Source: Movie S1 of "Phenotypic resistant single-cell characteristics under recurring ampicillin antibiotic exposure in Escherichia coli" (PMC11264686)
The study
The authors load E. coli K12 MG1655 from an exponentially growing, isoclonal, susceptible culture into a mother machine, a microfluidic device that holds cells in narrow growth wells under a constant supply of medium (supplemented M9, 37°C). They follow single cells by time-lapse microscopy, recording growth, division, size and death while ampicillin is repeatedly added and withdrawn.

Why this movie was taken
It is an example view of the device during recurring exposure. A row of vertical growth wells is seen in grey; red is presumably propidium iodide, the dye the authors use to determine cell death. In the experiments, 90-min exposures began 60, 330 and 1,080 min after the start, and growth was measured per 4 min. The ampicillin concentration shown is not stated (the study used 0-128 µg/mL; MIC 4 µg/mL). A faint "no treatment" label in the last frame probably marks a drug-free period, but this is unsure. No clock or scale bar is visible in the frames checked.

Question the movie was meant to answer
How do individual cells grow, divide, and survive or die across repeated periods with and without ampicillin?

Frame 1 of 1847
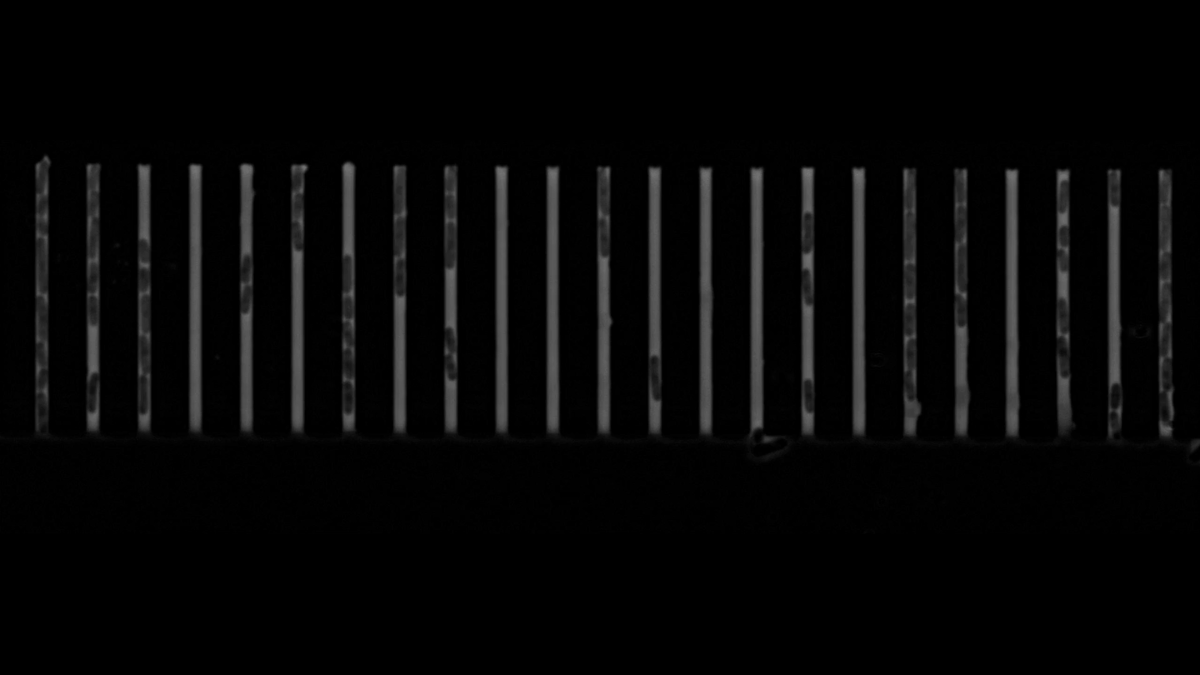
Each growth well holds a small file of E. coli descended from one or a few loaded cells, fed by medium diffusing in from the channel that runs past the wells' open ends. In such devices, the cell at the closed end keeps its place while its descendants are pushed toward the channel and washed away. Each rod elongates by inserting new peptidoglycan along its side wall, then builds a septum at midcell and splits.

Ampicillin will attack that process: it acylates the penicillin-binding proteins that cross-link peptidoglycan, while hydrolases keep cutting the wall. In other work, this blocks septation, causes bulging and lyses mainly growing cells. The experiment asks which cells withstand this repeatedly, and whether they resume dividing.

The cells now look intact and unstressed: short, smooth rods, with no filaments or bulges, and no visible propidium iodide, which enters only when the envelope is breached. Several lie end to end in pairs, probably recent sisters, as expected of an exponential culture before the first exposure, although one frame cannot show growth. Occupancy is uneven: some wells are nearly packed, others hold one or a few cells with gaps between them, and several are empty. Loading is therefore recent or incomplete, and growth has not yet filled the wells.

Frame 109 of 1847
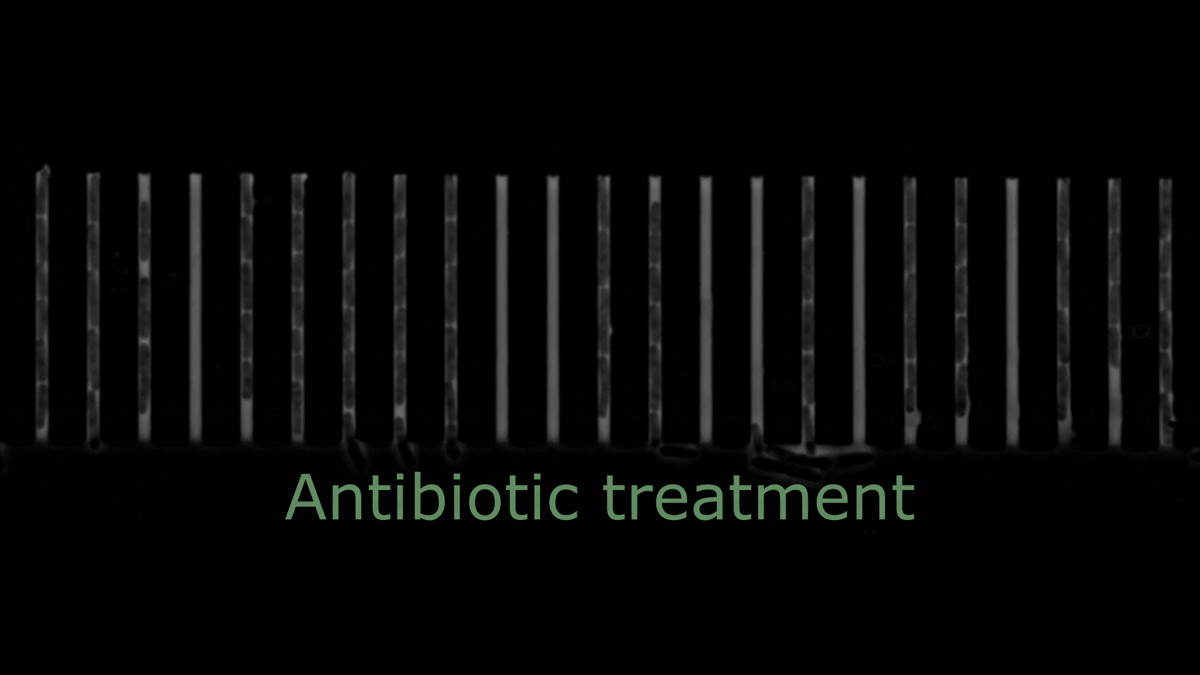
The cells grew and divided exponentially through the drug-free period, and they meet ampicillin, now labelled as started, while their walls are under active construction. The clearest lineage began as a lone cell partway down its well: it elongated, split into two, and both daughters lengthened and divided to give four, before the file spilled from the well mouth. Its total length grew roughly fivefold, a little over two doublings. If each acquired image stands for the stated 4 min, 72 min have passed and the doubling time is about 30 min, plausible for rich M9 at 37°C.

Most other files also closed their gaps, with surplus descendants pushed into the channel. Wells without cells stayed empty, so occupancy came mainly from division rather than new loading.

The rods remain smooth, septate and without visible propidium iodide. Ampicillin has probably only just arrived; in other work, bulging and lysis need further growth on an under-cross-linked wall. This synchronous-looking vigour should make the cells vulnerable, though they remain at different cell-cycle stages.

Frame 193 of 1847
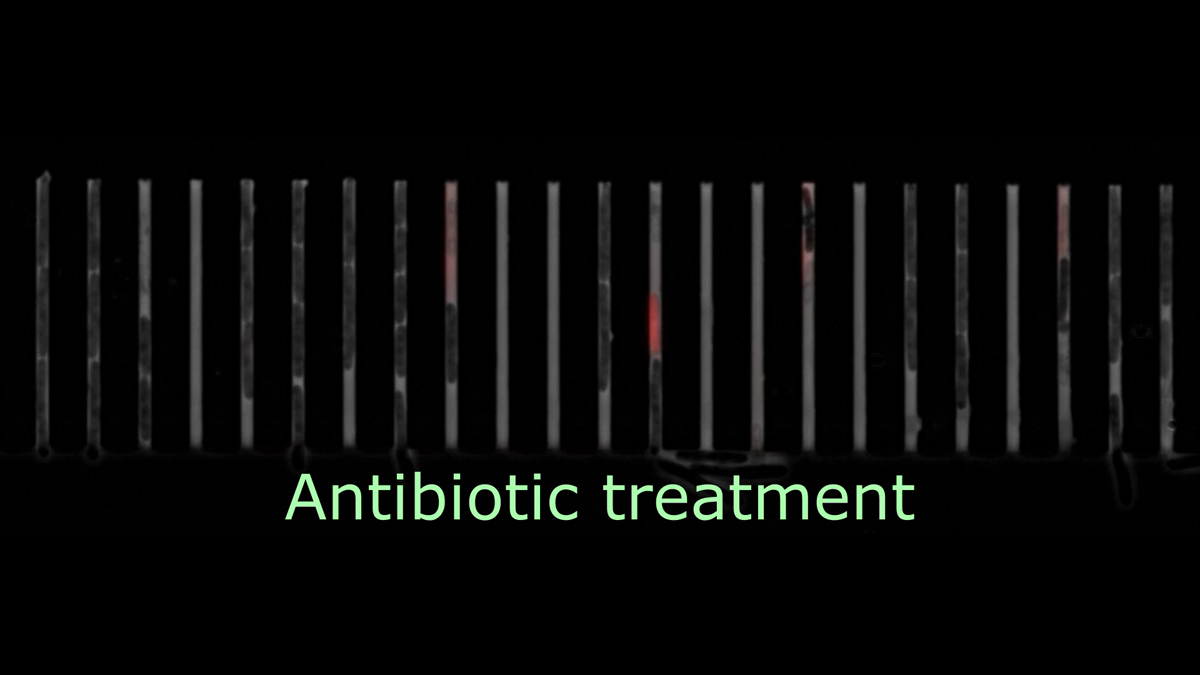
Ampicillin is now killing cells, but only after a lag in which they kept growing. Files went on elongating and spilling into the channel at close to the untreated rate, while the longest member of each surviving file became about a quarter longer, consistent with division being blocked before elongation, probably through PBP3 inhibition.

Lysis then came as a wave, starting about 40 min after treatment was first labelled; in a comparable device, lysis of another E. coli strain by 50 µg/mL ampicillin peaked at about that time [PMC12864937]. A lone cell at one well mouth lengthened, then abruptly faded to a ghost as its dense cytoplasm escaped. Soon afterwards cells in at least six other wells lost their dark cytoplasm, several at closed ends, and one file emptied to a distorted remnant, so deep positions gave no protection. Dark, apparently intact relatives persist beside many of them, suggesting that growth rate, cycle stage or wall state sets time to failure.

Propidium iodide appears only at the end, in several wells together, and some of the cells it marks had already been ghosts for more than 15 min. The dye therefore probably reached the cells late, so its absence until now says nothing about viability; intact dark cytoplasm is the better evidence.

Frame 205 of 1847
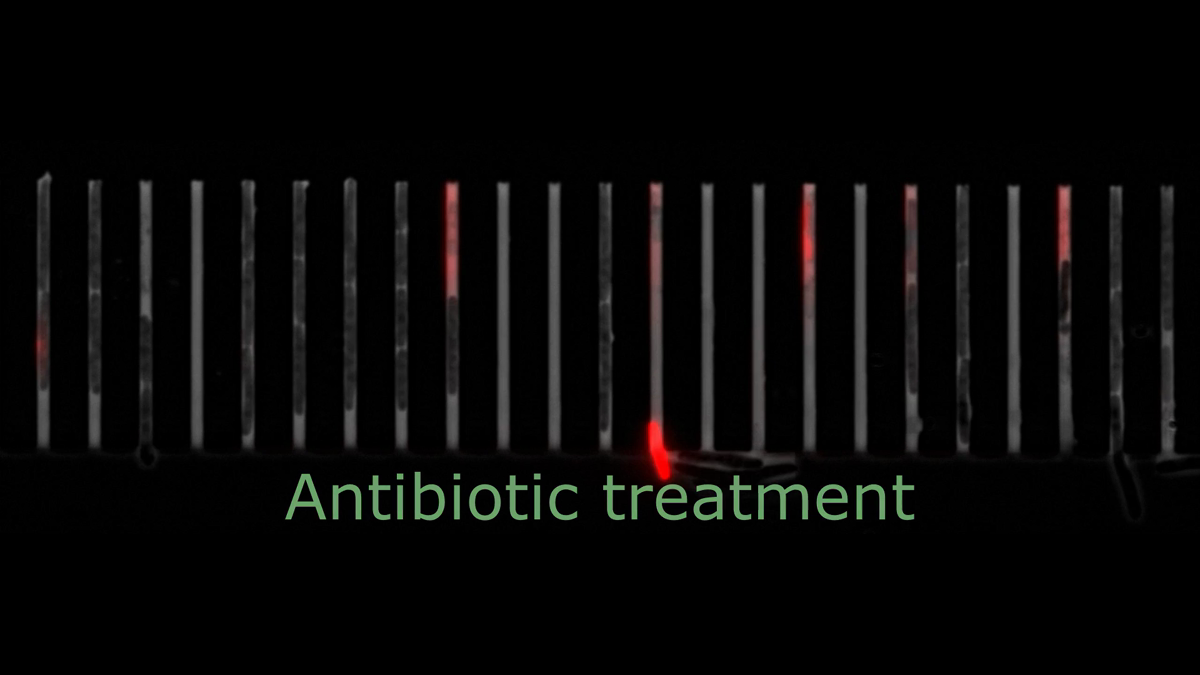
Ampicillin's damage is still killing cells one at a time, while intact neighbours keep growing. Several files lengthened by roughly a fifth, pushing toward the channel, and one dark rod elongated beside its dead, dye-marked relative. Wall hydrolysis and turgor therefore still act on poorly cross-linked peptidoglycan in these cells, and growth alone does not yet show that they will survive.

The clearest death is a rod bent out of its well mouth: first dark and unstained, it then filled intensely with propidium iodide without losing its outline. Its membrane was breached while much of its DNA and RNA remained for the dye to bind. Its dead neighbour deeper inside brightened, then faded to haze, probably as nucleic acid leaked out. The distorted remnant noted earlier lost its dark cytoplasm before staining strongly, and two further files gained signal.

Several mouth cells disappeared unstained, so they may have been washed out rather than killed. The fading label may mean exposure is ending, but neither recovery nor renewed division can be inferred yet.

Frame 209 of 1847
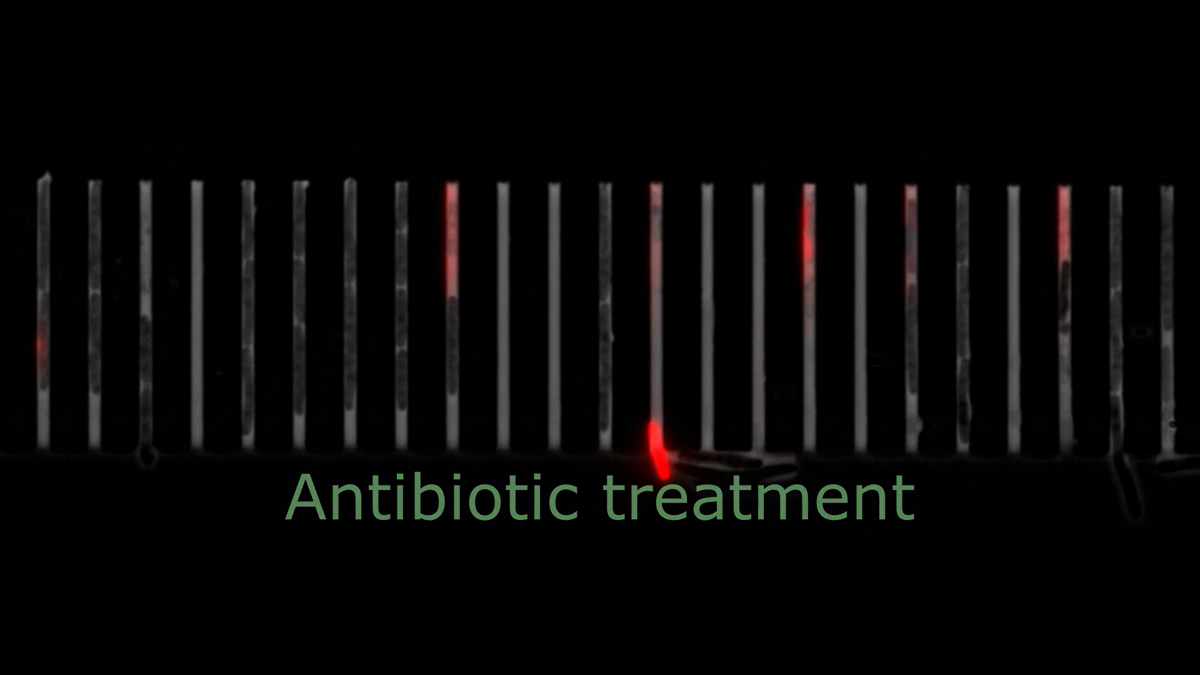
The bacteria show no resolvable growth, division, lysis or new dye uptake over this interval. The ends of the intact rods, the gaps between neighbours, and both the extent and strength of propidium iodide in the dead cells all match the previous frame. Even the loose cells outside the wells have not shifted, although medium flows past them. Probably the same acquired image is being held while the label fades, so this stillness should not be read as growth arrest, tolerance or an end to killing.

The population therefore stands where it did: dark, unstained rods persist, some directly beside breached relatives. Whether they survive depends on what cannot yet be seen, namely how much of their cross-linking machinery is still acylated and whether new penicillin-binding proteins can restore the wall before hydrolysis and turgor rupture it.

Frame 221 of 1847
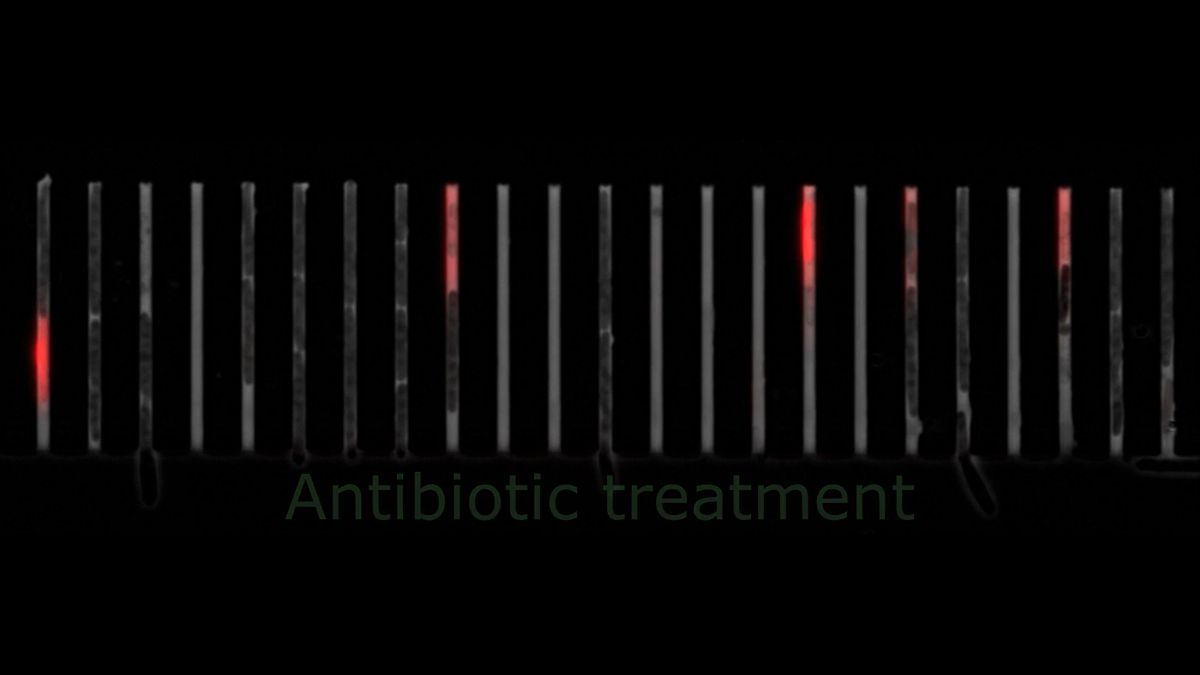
The surviving *E. coli* are still building wall and elongating, while ampicillin damage claims another cell. The intact rod just below its dead, dye-marked relative lengthened by about a quarter, and several full files advanced similarly and now protrude from their mouths. If this covers two 4-min acquisitions, that is close to the untreated rate. New septa are not evident, so this is growth without proof of recovery.

The cell that carried only a faint propidium iodide core now stains strongly along its body and has lost its dark outline, as expected when a breached envelope lets dye reach nucleic acid; its neighbour at the closed end stays unstained. Another dark rod beside a dead cell did not lengthen measurably, so dark contrast alone does not mean a healthy survivor.

The intensely stained mouth cell and the loose rods beside it washed away, and the haze deeper in that well vanished, leaving almost nothing of that lineage. Another file lost its outermost cell unstained, by expulsion or lysis.

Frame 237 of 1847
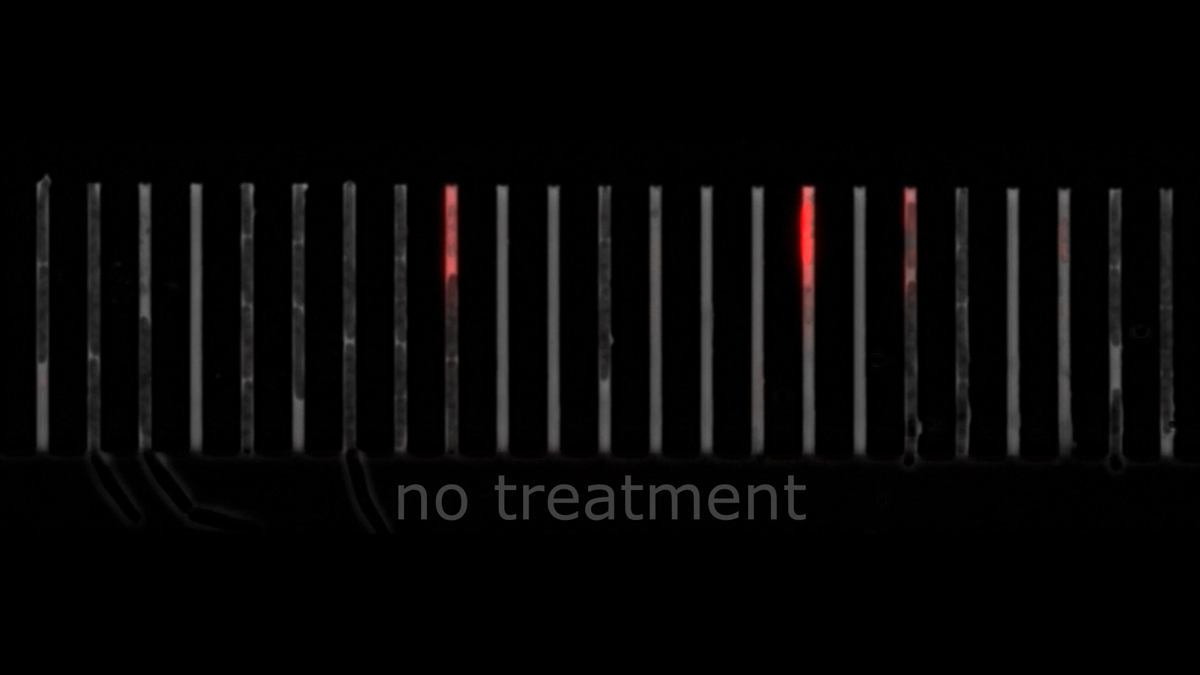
Ampicillin is now labelled as withdrawn, and division is reappearing among the survivors. The intact rod below its dead, dye-marked relative lengthened by at least 40% to reach its well mouth, while a faint midcell boundary sharpened into a clear septum. New septa also appear in at least two other files. New penicillin-binding proteins have probably begun replacing acylated ones, restoring PBP3-dependent septation. Some septa may have started before the drug cleared, so this shows resumed division but not yet lasting recovery.

The backlog of growth remains visible in the very long cells protruding from several mouths. Growth also clears the dead: the intact file at one end of the row advanced, and its stained outer member was carried toward the mouth and lost. A brightly stained rod outside the wells came and went, probably a corpse drifting past.

The dark rod that had not lengthened disappeared early, along with most of its dead neighbour's signal, through lysis or expulsion. No resident cell clearly takes up new propidium iodide.

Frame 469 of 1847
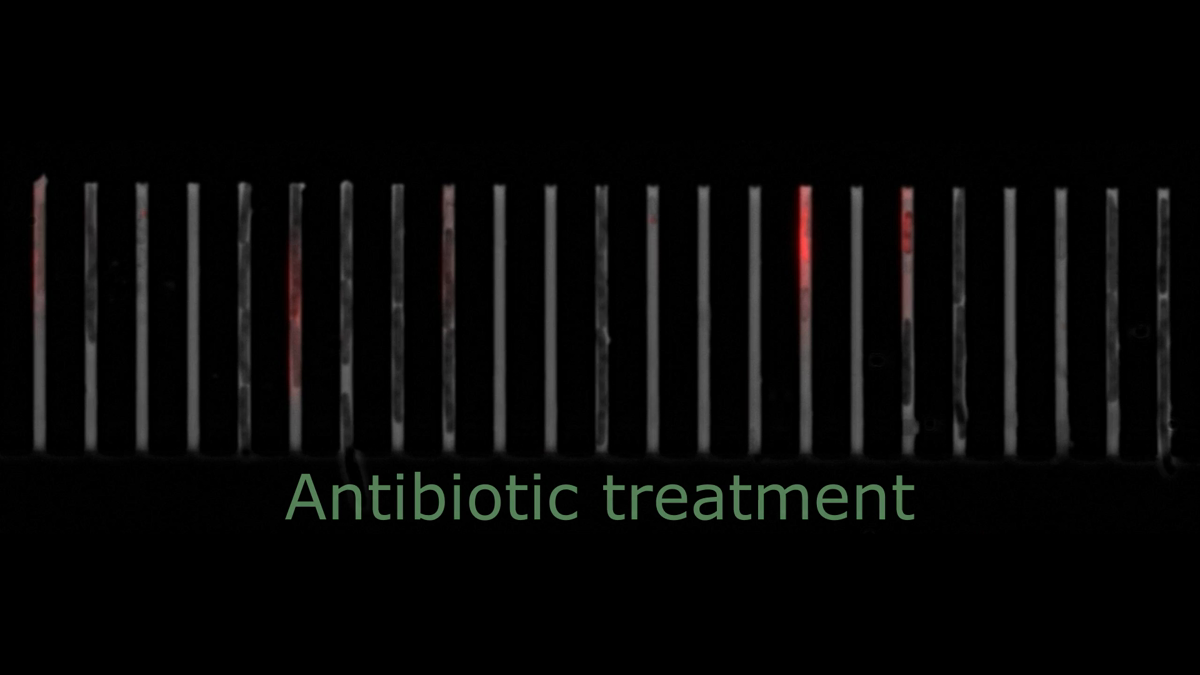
The survivors used the drug-free period to restore division, and blocked septation and killing have now returned, starting before the label changes to treatment. After withdrawal the longest cells shortened by about a quarter into regularly septate files, as expected if fresh penicillin-binding proteins restored septation. Beside one early casualty, the living file grew back into its relative's pale remains as far as the closed end, then abruptly lost most members. The faintly stained survivor kept growing and dividing, so weak propidium iodide does not mark death; it may label nucleic acid outside living cells, as in E. coli biofilms [PMC6482146].

Over roughly the last 40 min the dye faded in every corpse, and as haze in empty wells, then began to return. Bleaching cannot reverse, and corpses lost different fractions, so free dye in the medium probably fell and recovered, perhaps with a change of medium.

As it faded, cells became about 40% longer while still doubling in roughly 30 min, so division failed rather than elongation. One lineage's outer cells ghosted, then its closed-end cell did too. A whole unstained file vanished between consecutive images. In a third, the outer members became pale ghosts, later marked by returning dye, while the closed-end cells stayed dark. Surviving the first exposure gave these lineages no lasting protection, which favours transient differences in cell state over heritable resistance.

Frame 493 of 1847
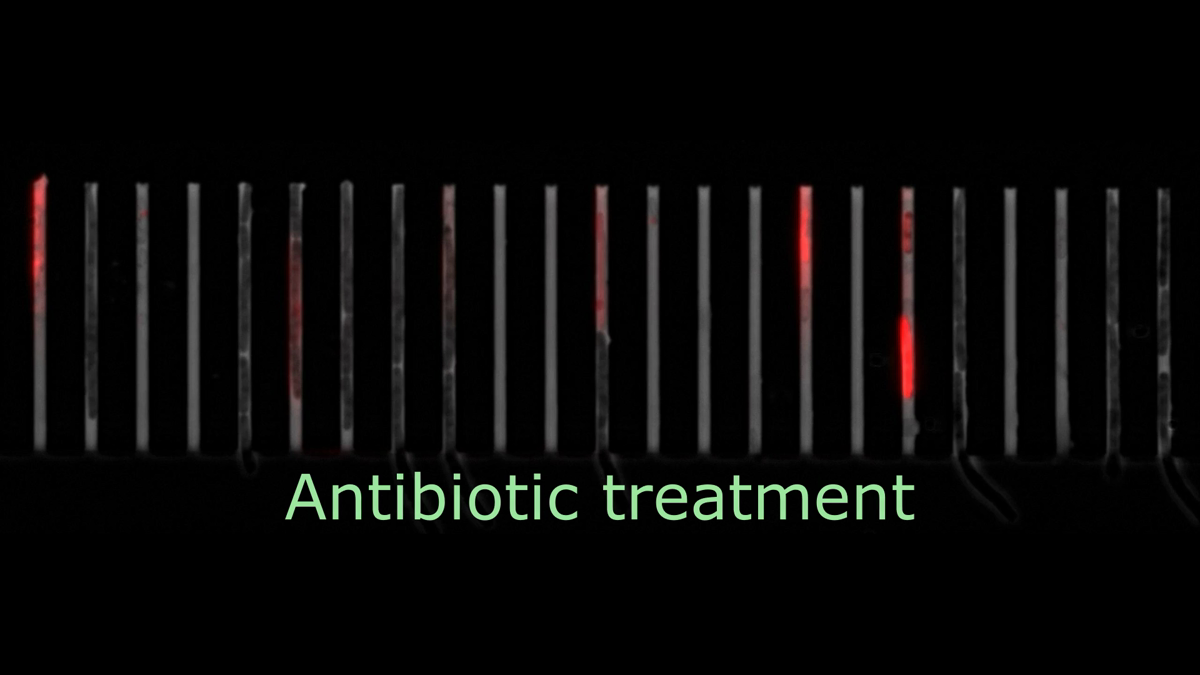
Ampicillin is breaching some members of the population while close relatives still grow, and the old corpses regain their earlier brightness together, so dye is again available to mark new breaches. The clearest death is the dark rod partway down its well: its growth had stalled, then it filled with propidium iodide, faintly then intensely, within its original outline. Its envelope probably became permeable without bursting, leaving nucleic acid for the dye to bind. A non-growing rod can therefore still die. Another file stained progressively through its closed-end half, while its outer relative stayed dark and unstained and protruded from the mouth. The closed-end cell that had just ghosted at one end of the row now stains intensely.

Elsewhere, two unstained files lengthened by roughly 40–50%, and long, apparently undivided cells bend into the channel. Side-wall synthesis thus continues while septation lags, consistent with PBP3 inhibition.

The half-lysed lineage is recovering through its own dead. Its dark closed-end cells lengthened by more than half and now carry septa within the dye-marked stretch left by their lysed siblings, so that signal overlies living cells.

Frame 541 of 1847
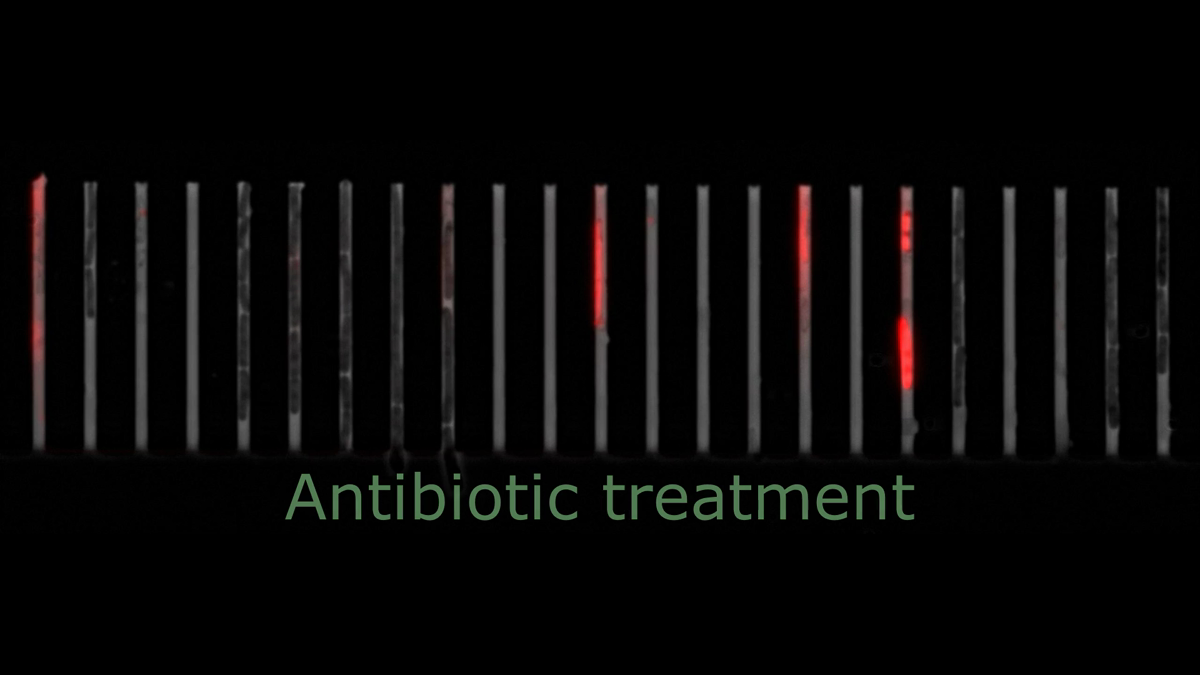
The survivors are growing and dividing before treatment is labelled as over, though not in step. Several files repeatedly reach their mouths, shed outer cells and refill; septa sharpen and neighbours separate, leaving shorter rods. One file, by contrast, is still a long, almost undivided filament filling most of its well. Enough penicillin-binding protein activity, including PBP3, probably remains or has been restored to finish septa in most lineages. Whether this reflects tolerance, incomplete inhibition or a label that does not match drug delivery is unclear.

The half-lysed file loses nearly all its propidium iodide signal within a few minutes as living cells surge toward the mouth, then lengthens and divides. A faint patch stays fixed in the well while cells slide past it. The signal was therefore probably nucleic acid from lysed siblings lying around the living file and pushed out by growth, with some stuck to the well wall, rather than dye that entered and left living cells.

True casualties do not resume growth: one closed-end half intensifies into a compact stained rod, and its unstained outer relative divides, grows out of the mouth and disappears, probably washed out. Growing only on the mouth side thus let a living lineage vanish behind a corpse.

